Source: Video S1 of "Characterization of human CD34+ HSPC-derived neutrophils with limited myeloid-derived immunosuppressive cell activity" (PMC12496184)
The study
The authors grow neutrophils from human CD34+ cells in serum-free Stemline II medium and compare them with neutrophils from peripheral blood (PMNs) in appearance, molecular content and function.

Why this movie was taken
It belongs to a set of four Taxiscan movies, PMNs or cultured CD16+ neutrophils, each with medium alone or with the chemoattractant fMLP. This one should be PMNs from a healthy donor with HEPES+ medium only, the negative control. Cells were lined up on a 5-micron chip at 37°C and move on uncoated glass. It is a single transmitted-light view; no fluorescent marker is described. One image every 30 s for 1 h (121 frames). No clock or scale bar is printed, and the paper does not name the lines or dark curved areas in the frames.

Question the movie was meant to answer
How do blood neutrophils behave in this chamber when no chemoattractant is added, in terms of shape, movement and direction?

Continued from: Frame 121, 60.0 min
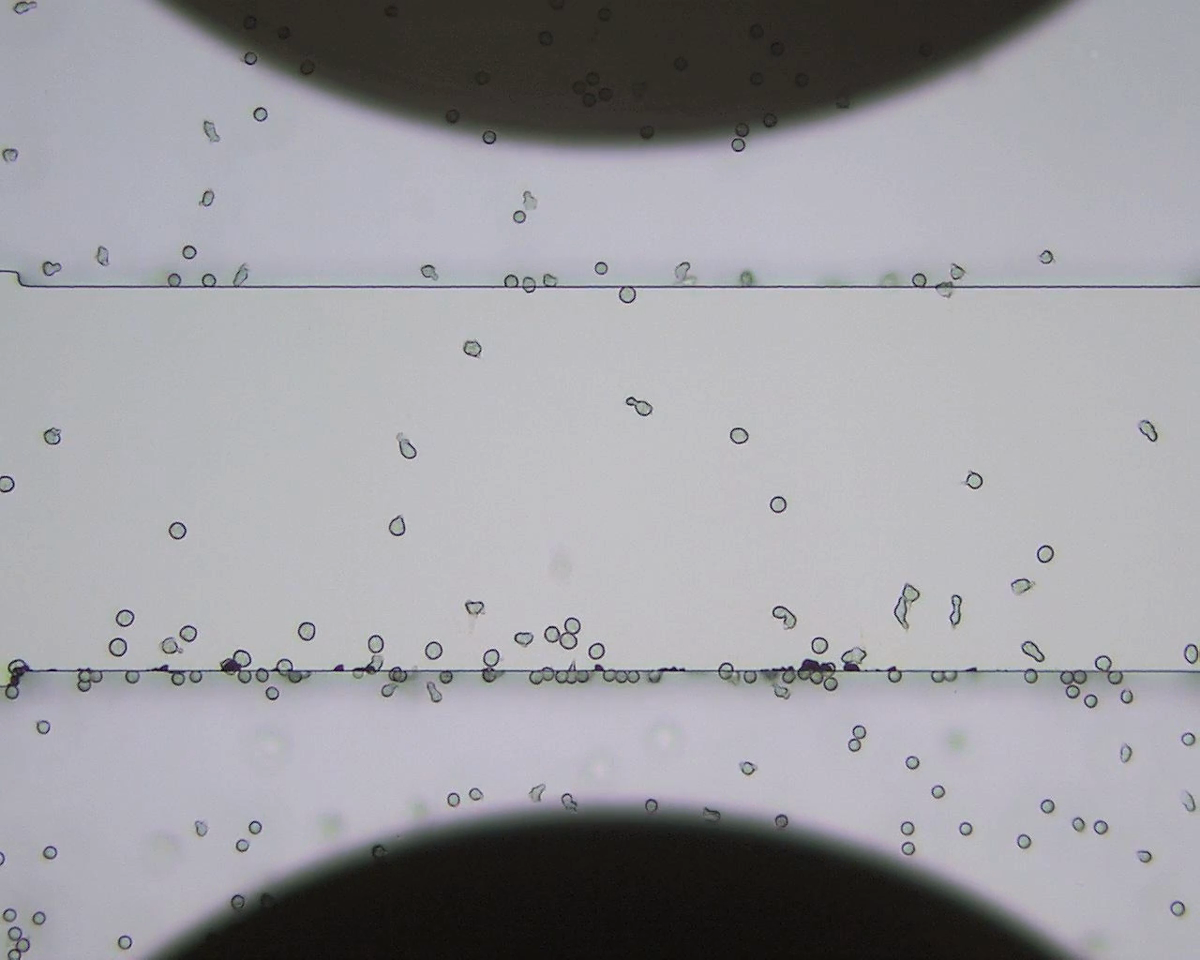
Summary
Blood neutrophils crawl by keeping a protrusive front, known from other work to depend on Cdc42, Rac and actin, opposite a RhoA- and myosin-contracted rear (PMC8595366). Apparently with no added attractant, a subset did this here. At 0 min cells crowded the loading edge, some already irregular, and the gap beyond was almost empty. From 2 min polarised cells crawled inward, many with trailing tails, while round neighbours stayed put. Leaders forked, resolved to one front and turned (3.5–5.5 min). The first left the gap at 11 min; by 13 min crawlers were strung out across it, and by 18.5 min several were running back toward the loading edge.

Cells then cycled between crawling, rounding and restarting, while the resting pool supplied new crawlers (22–27 min and later). A loose stream formed by 34 min and dissolved by 36.5 min. Most contacts were brief and no swarm formed. At 60 min cells still polarised and travelled on different headings, though many remained round.

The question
In this chamber, blood neutrophils are mixed: many stay round and still, while others polarise spontaneously, crawl intermittently and change direction. About half of the cells tracked in the gap were moving in the first ten minutes and about a fifth in the last ten, partly because crawlers leave while round cells stay. Direction is now largely answered. Net travel was inward, but mid-gap crawlers heading sideways turned inward about as often as back (54 of 93), so dispersal from the loading edge explains most of it. The companion movie with matching chip and cells behaves as the fMLP partner should: nearly every cell leaves the edge, the band advances together, most of the gap is empty by 20 min, and 19 of 20 sideways cells turn inward. That supports this file as the medium control, by behaviour rather than by label. A very weak cue or edge guidance remains possible, and drifting round cells make counts beyond the far edge unreliable.

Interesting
1. The attractant seems to add starting and steering rather than speed. Crawlers here moved about as fast as those in the probable fMLP movie (about 1.4 and 1.5 diameters per minute at 4–18 min), yet only about half moved and headings were loose. Another study describes primary human neutrophils as non-motile before stimulation (PMC10245588), so handling, glass or confinement may have primed these. The comparison rests on one movie each; repeat it across donors, coatings and ceiling heights.

2. Single neutrophils arrest for tens of minutes and restart. One crawled early, paused from about 13 to 25 min, ran back, stalled from 30 to 43.5 min, then crept inward; another stopped at 14.5 min and crawled again at 49.5 min. Paused cells also gained and lost points in place (23, 56.5–60 min). The observation is solid; lapsing front signals or poor traction are guesses. Rac and myosin reporters would test them.

3. Groups briefly share a course. The stream at 34 min and shared turn at 36.5 min could reflect relay by LTB4, which chemotactic neutrophils are known to secrete (PMC8262914), but chance is plausible; confidence is low. Compare turning toward neighbours with randomised tracks, then block BLT1 or LTB4 synthesis.

